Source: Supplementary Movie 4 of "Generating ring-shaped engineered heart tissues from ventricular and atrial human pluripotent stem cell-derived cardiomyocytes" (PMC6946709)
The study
The authors turn human embryonic stem cells (HES3-NKX2-5 eGFP reporter line) into atrial or ventricular heart muscle cells, embed them in collagen to form ring-shaped engineered heart tissues (EHTs), and study their electrical and mechanical behaviour.

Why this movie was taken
It is part of the optical mapping of atrial EHTs in their own baseline rhythm, without pacing. The tissue is loaded with the voltage-sensitive dye Di-4-ANBDQBS, whose fluorescence follows membrane potential, and filmed with a fast EM-CCD camera on a fluorescence macroscope. Blebbistatin is used to suppress contraction. Labels in the frames read "Atrial EHT in arrhythmia" (a grey-scale view) and "Atrial EHT in arrhythmia- Phase map" (a colour view, where colour stands for the phase of the electrical cycle; no colour key is visible in the frames seen). The views seem to follow one another and may show different EHTs. Frame interval, playback speed and scale are not given.

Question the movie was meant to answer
How does electrical activity travel through atrial EHTs during these rhythms, and does the pattern vary between recordings?

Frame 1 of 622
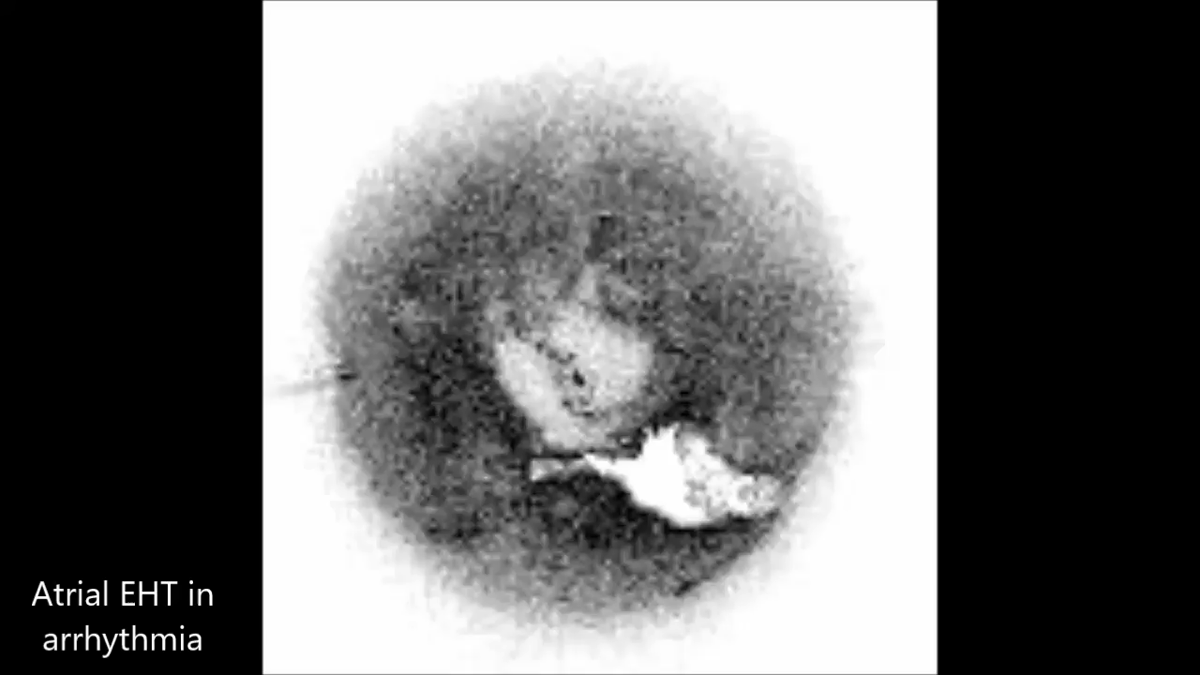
This is a ring of atrial cardiomyocytes, derived from human stem cells and held in collagen, which should behave as one excitable sheet wrapped around a hole. In heart muscle generally, sodium channels drive each cell's upstroke, current passes through gap junctions to depolarise the next cell, and potassium currents then repolarise it. Until it recovers, the cell is refractory, so a wave cannot immediately turn back. Atrial cells usually have short action potentials, which shortens the stretch of refractory tissue behind a wave. A ring also offers a closed path, so a wave could re-enter if the tissue ahead has recovered by the time it arrives. The recording tests whether unpaced activity spreads from a focus, circulates around the hole or rotates within the muscle; blebbistatin inhibits myosin so that contraction does not masquerade as voltage.

Here the muscle forms a broad annulus around a pale centre, probably the lumen. Tissue beside and below it is darker than the upper part, which could mean cells at different membrane potentials, but uneven dye loading or tissue thickness would look similar. The intense irregular patch beside the lumen is probably not a wavefront, though only its persistence would show that. The label says arrhythmia; one frame cannot reveal direction, rate or mechanism.

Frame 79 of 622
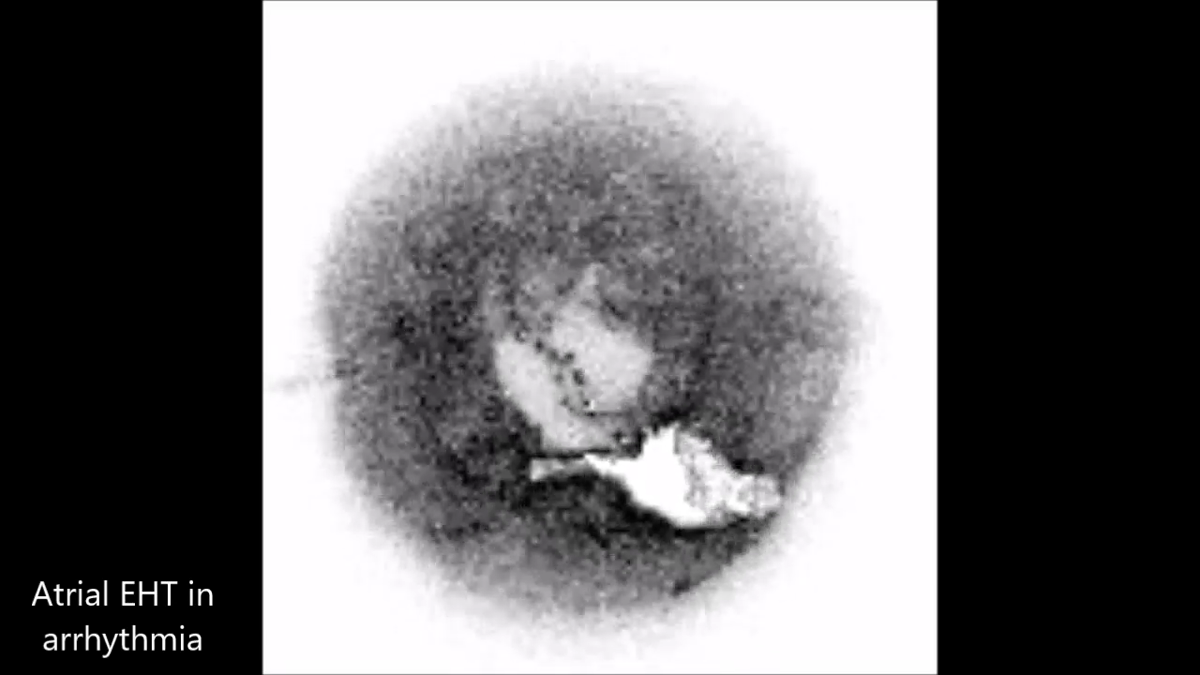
The atrial muscle is firing fast and regularly, as a train of waves that follow one another round part of the ring. On the flank across the lumen from the intense patch, the shading repeats about every ten movie frames and swings roughly three times as far as in the lumen, so it is a rhythm in the cells and not noise. The swings are hard to see in any single frame because voltage dyes change brightness by only a few percent per action potential, on a large fixed background.

Averaged over cycles, bright and dark groups of cells alternate within the wall. They move counterclockwise in this view, from the flank beside the patch, over the muscle beyond the lumen's upper edge, and down the opposite flank. That trip takes about three and a half cycles, so several fronts travel at once, which requires cells to recover quickly, slow conduction, or both.

The intense patch keeps its outline, so it is not a wavefront; muscle next to it gives no readable signal. The train's origin is hidden there, and a focus or re-entry could feed it. The lumen's edge holds still, as expected if blebbistatin has uncoupled excitation from shortening.

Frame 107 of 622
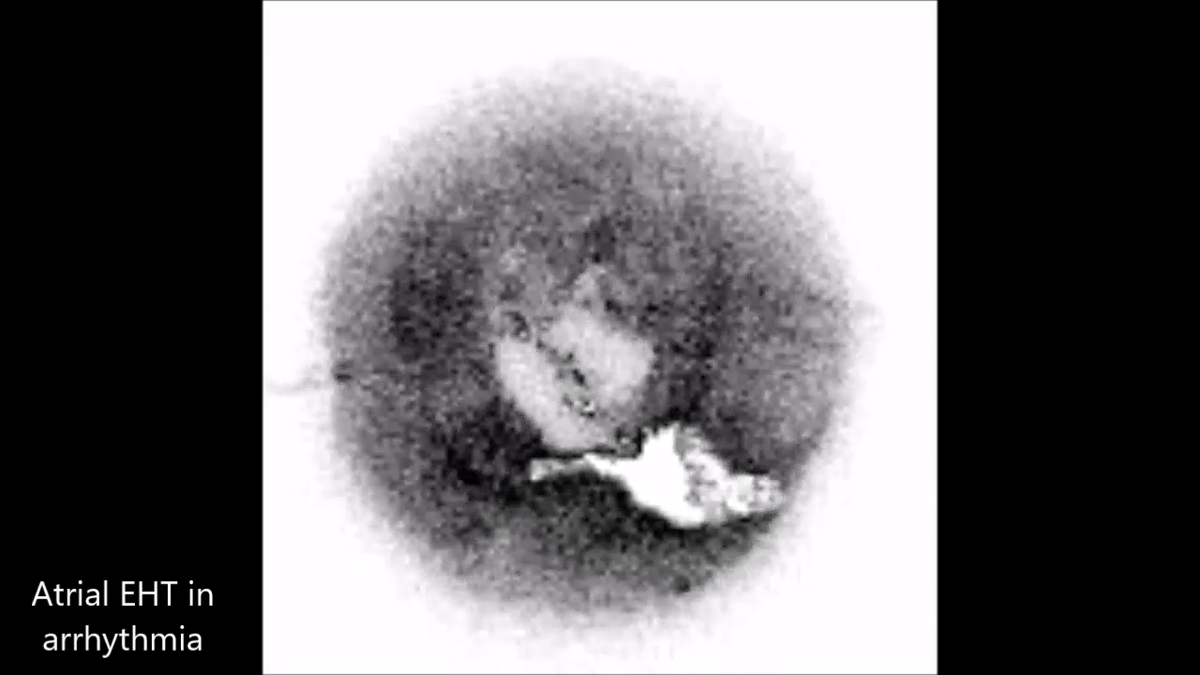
The atrial muscle keeps the same ten-frame rhythm through about three more cycles, so the arrhythmia is organised and sustained. On the flank opposite the intense patch, neighbouring groups of cells darken and pale separately because successive waves are passing through them: at any moment one group is depolarised while the next is recovering. The current frame's darker areas, beside the upper lumen and near its lower edge with paler muscle between, probably sample that short-wavelength pattern. In cardiac muscle generally, short action potentials and slow conduction allow such crowding.

The order is consistent from cycle to cycle: activity still moves counterclockwise over the top of the ring and then down this flank. That weakens the idea of many wavelets wandering at random. It does not settle the source, because the muscle beyond the lower lumen and near the patch gives too little signal to show whether the waves close a circuit around the hole or start from that side. The lumen still does not shorten, so gross contraction is an unlikely cause of the signal.

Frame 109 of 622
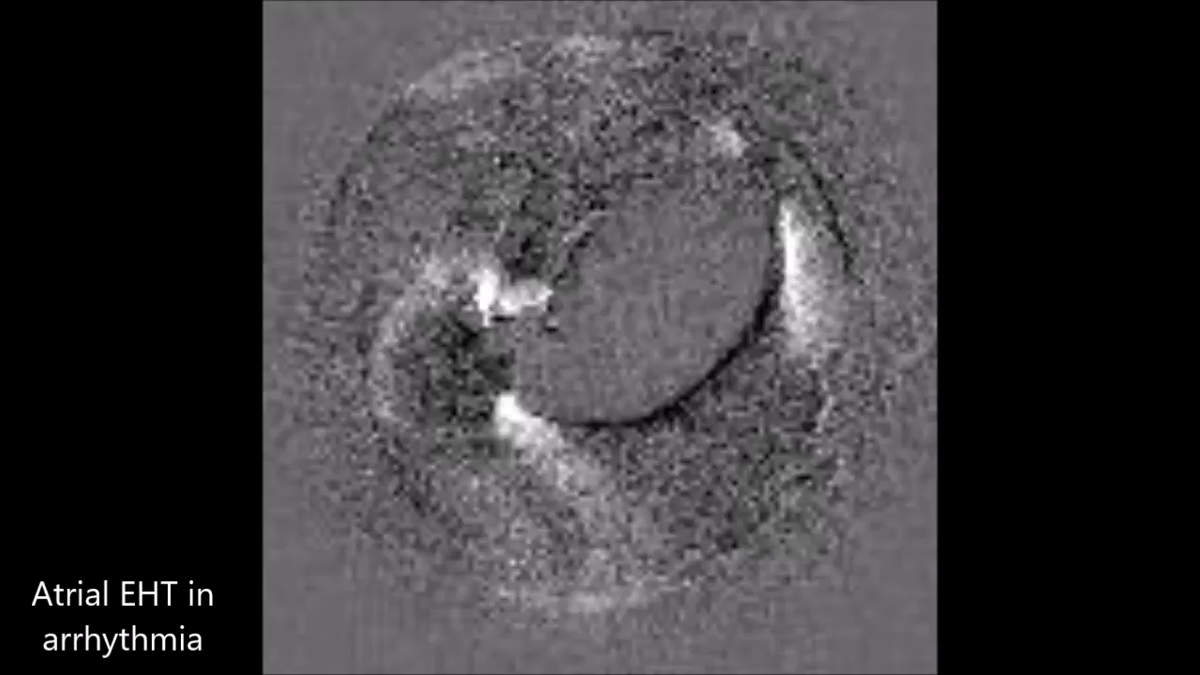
This is a new recording, probably of another atrial ring: a larger, off-centre lumen replaces the old one from one frame to the next, so the change is an edit and not an electrical event. The flat grey background suggests that fixed fluorescence has been subtracted, leaving mainly what changes.

The muscle now looks electrically divided. A pale band crosses the wall obliquely from the lumen toward the outer edge, a fainter arc curves around a darker area on the adjacent flank, and a separate pale strip lies in the narrow wall across the lumen. If these are voltage signals, several regions of one ring are at different phases, as with multiple wavefronts or re-entry. In general, a bigger hole lengthens the circuit, giving cells more time to recover before a wave returns.

The brightest spots and dark rim hug the lumen, where slight residual movement could mimic voltage. No direction can be read yet.

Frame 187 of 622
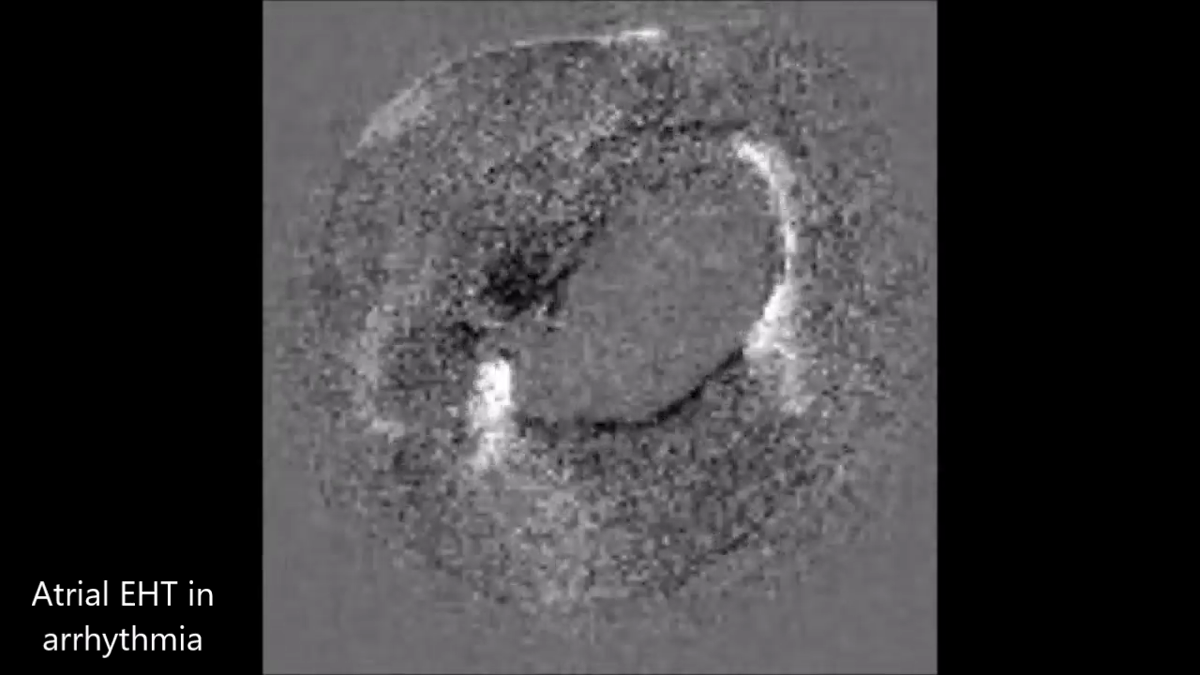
The atrial muscle sustains a regular re-entrant rhythm: waves run clockwise around the lumen in this view, and the whole pattern returns about every 12.6 movie frames. The strip in the narrow wall slides toward the muscle below the lumen, becomes the oblique pale band there, and moves on to the adjoining flank as the next strip appears in the narrow wall. Crossing from the narrow wall to that flank takes about one and a half cycles, so two waves usually share the ring. The muscle must therefore be excitable again well before a wave has gone round.

On the flank, the front does not simply pass. It swings from below a spot at the lumen's edge, up its outer side as the curved arc, then into the bright patch above it, while cells that have just fired go dark. This clockwise turn recurs each cycle, as expected of a rotor in the wall, with its core at or near the hole. Activity also emerges at the outer margin of the upper wall and spreads both ways, so the circuit may leave the lumen's edge there.

The steps go forward only. Weak signal in the upper wall leaves it uncertain whether one circuit encloses the hole, a local rotor drives everything, or both coexist.

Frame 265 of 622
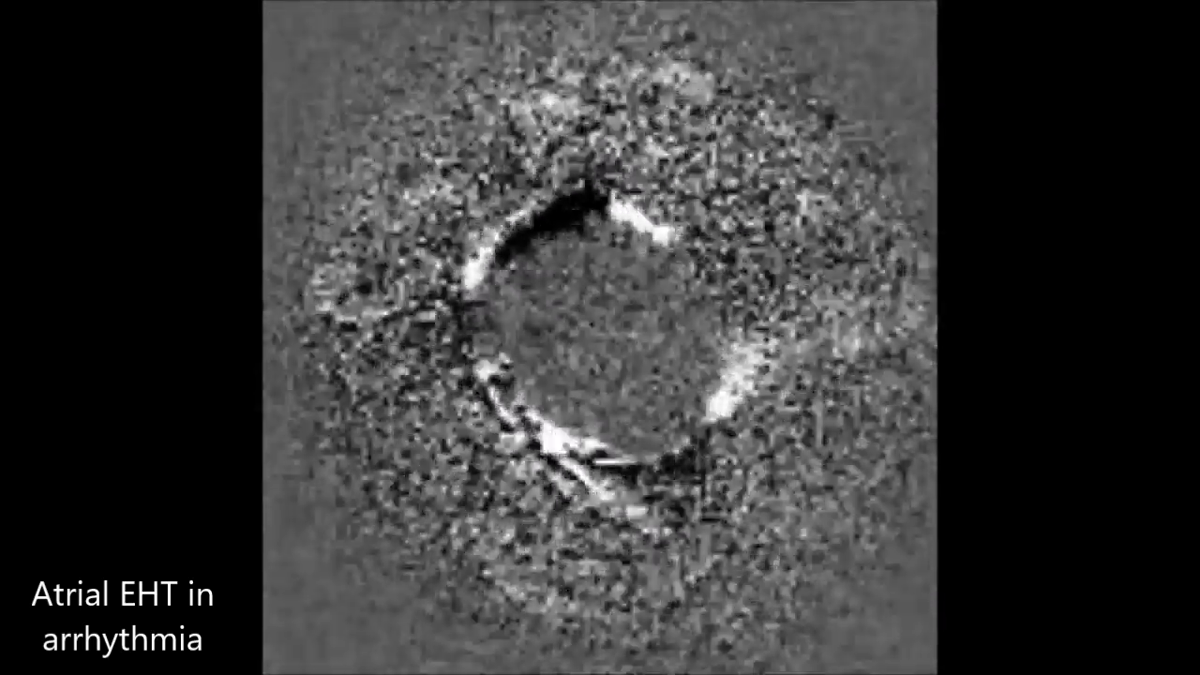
The second ring kept its clockwise rhythm until its recording ended, with a cycle steady at about 12.6 frames. The bright block and dark patch beside the lumen belong to that cycle: each group of cells brightens as the front swings through and then darkens, so they support the rotating circuit.

A third recording begins at frame 229, probably of another ring, with a smaller, rounder lumen. Its muscle fires from one flank, and each activation splits into two fronts that run opposite ways along the lumen toward the wall bearing the forked streaks. The flank is dark at first; a segment then appears on either side of it, the two move apart, and the next pair follows. After a first interval of 12 to 16 frames, new pairs leave about every ten. The fronts probably cancel where they meet, each facing refractory muscle behind the other. A single wave circling the hole would give one front moving one way, so it fits poorly. A focus, a small circuit within the flank or a breakthrough from deeper muscle could launch such pairs.

The forked streaks barely change as fronts pass, suggesting edges or folds. Stronger grain hides much of the activity deeper in the wall.

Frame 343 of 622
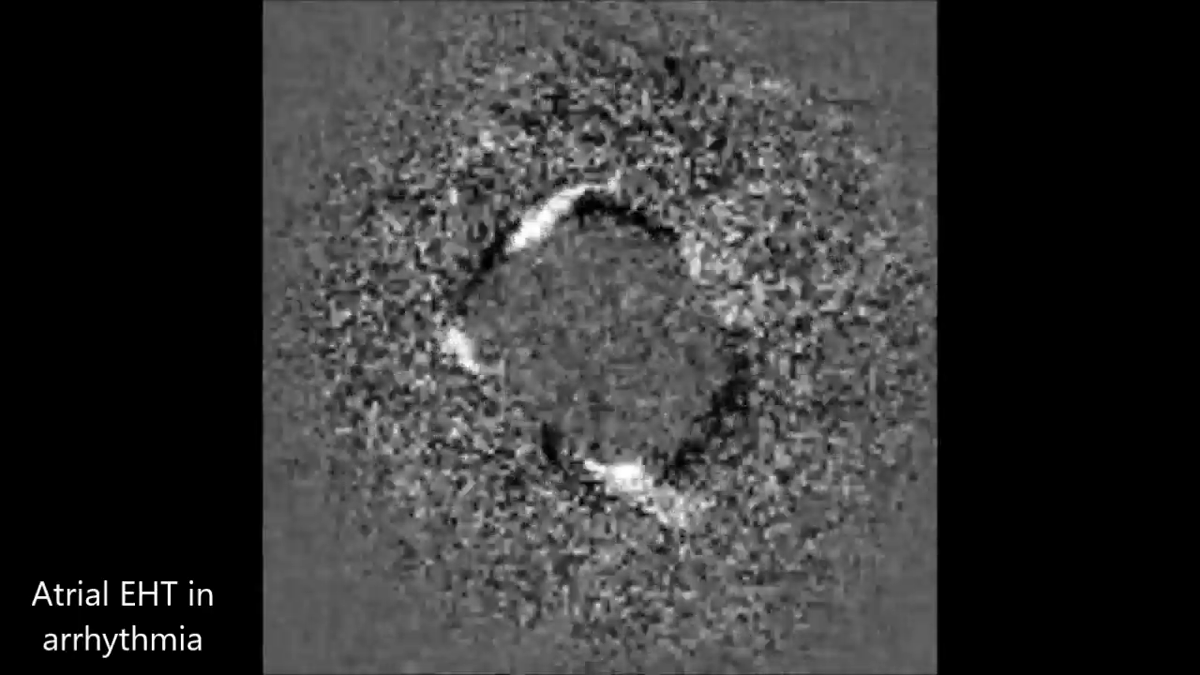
The third ring keeps firing from the same flank, probably driven by a small re-entrant circuit inside it. Fronts leave that flank about every ten frames and run both ways around the lumen, ending near the wall with the forked streaks; the sequence repeats in order over seven or eight cycles, so the two-way spread is real and not an effect of sparse sampling. In one arm, two bright segments with dark muscle between them move the same way, because a new wave starts before the last has finished. That needs short refractoriness, slow conduction or both.

Deeper in the source flank single frames are too grainy to follow, but averaged over cycles the active region curls clockwise around a spot midway through the wall. All stages of the cycle meet around that spot, as expected of a rotor, whereas a simple focus should spread as closed rings. An off-centre focus with uneven conduction remains possible.

The forked streaks persisted through most of these cycles and then faded abruptly just before the current frame, while the waves continued unchanged. They are therefore probably folds or edges that shifted slightly, and not part of the electrical cycle.

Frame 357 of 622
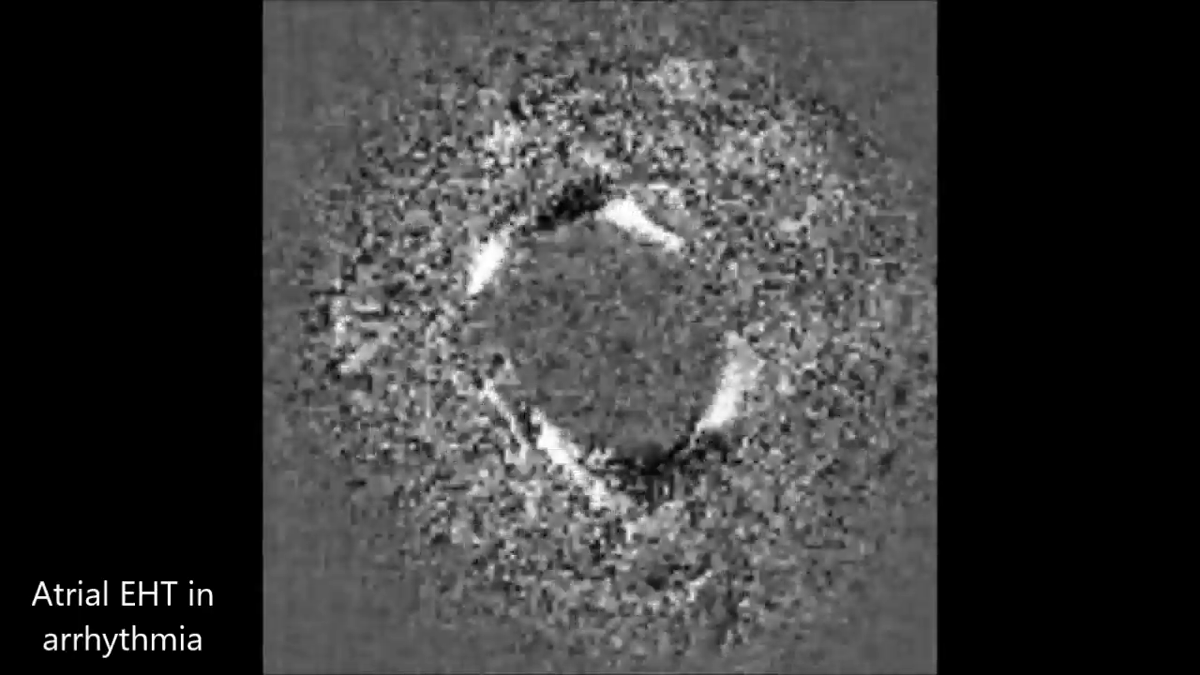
The third ring's muscle fires again from the same flank before its previous waves have finished crossing the ring. That flank pales, and its activity splits into two segments that run opposite ways along the lumen. A similar pattern returns after about ten frames, the same cycle as before, then the next pair sets out.

Both arms now hold two bright segments with dark muscle between them. Across the recording a front takes about 15 to 16 frames to cross half the ring, or one and a half cycles, so each new wave enters muscle that has only recently recovered. Paired waves probably cancel near the forked streaks, where both arms end, though no single collision is resolved. Before the latest split, a faint pale arc curved through the source flank; its place agrees with the clockwise curl there, so activity probably reaches the rim from a small rotor within the wall.

The streaks return over this interval without following the ten-frame cycle. They probably reflect a slight shift of the tissue or a fold, which leaves the propagation reading intact.

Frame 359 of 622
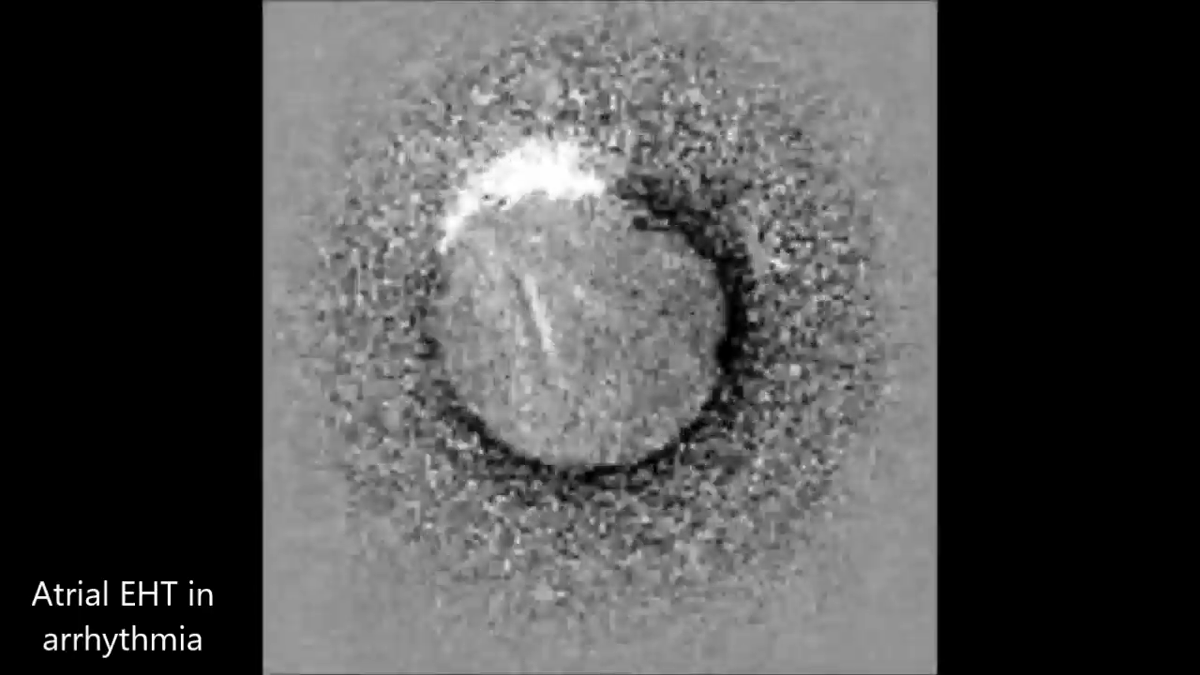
A fourth recording begins here, probably of another atrial ring. The third ring's two segments per arm are replaced at once by a rounder lumen with a different pattern, so this is an edit and says nothing about how that ring's arrhythmia ended.

This ring's muscle appears to carry one broad active region instead of several. A single bright arc lies along the upper lumen, and most of the remaining rim is dark. If bright means depolarised, one group of cells is active while the rest is resting or recovering. One wave circling the hole would look like this, with enough recovered muscle ahead to keep going, but so would a focus that has just fired. The arc ends abruptly against dark muscle on one side and tapers on the other, which may distinguish front from tail, though direction needs later frames.

The pale streak inside the lumen, where no muscle is expected, is probably a fibre or slight movement, so the rim signal may also be partly mechanical.

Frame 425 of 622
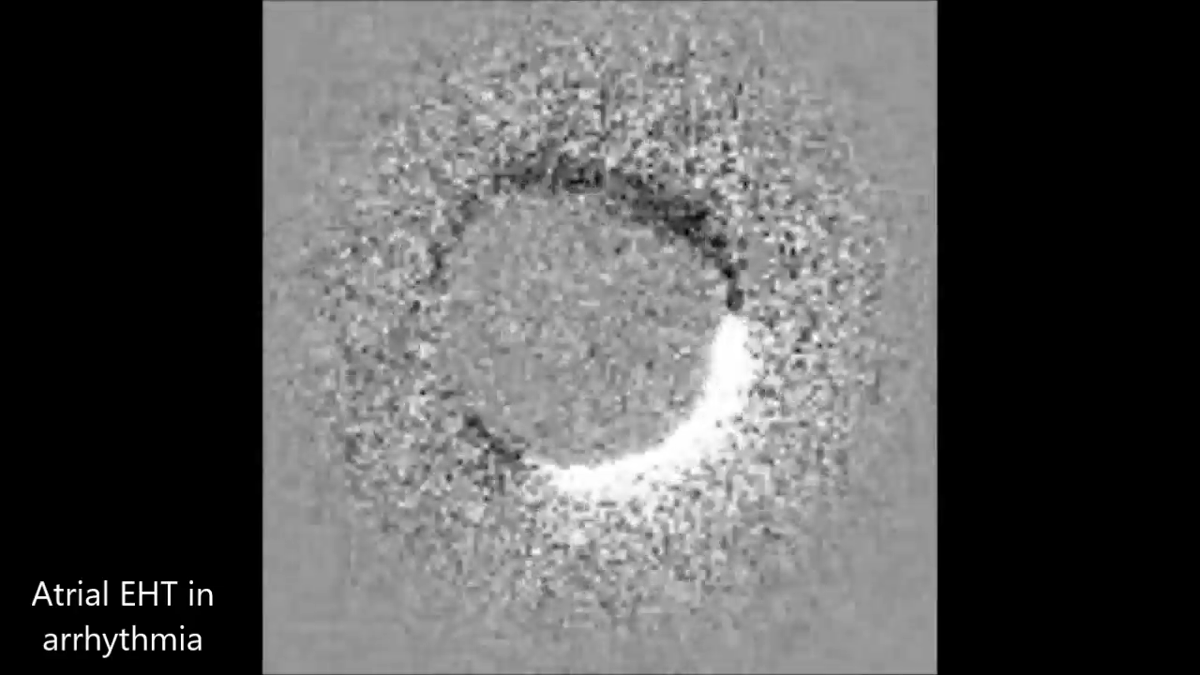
The fourth ring's muscle sustains one wave that circulates counterclockwise around the lumen, a clear case of re-entry around the hole. The single active region leaves the upper wall, slides down the weaker flank, crosses the lower wall, climbs the opposite flank and returns to the top, one turn every 18 movie frames or so. It completes more than three turns here and has just reached the lower wall again. No second bright segment leaves from a common point, so a focus launching paired waves, as in the third ring, does not fit.

Each cell fires, recovers while the wave crosses the rest of the ring, and is then re-excited. Bright time is only about a fifth of the cycle at most places, so the long dark stretch probably includes fully recovered muscle.

On every turn the arc nearly disappears on the weaker flank, leaving only faint paling, then brightens beyond it. The wave must therefore still conduct through that muscle, which may be thin or poorly stained. It also advances there at about half its angular speed on the opposite flank, so conduction may be slower.

The lumen streak fades over several turns and does not follow each one, so it is not a sign of cyclic movement.

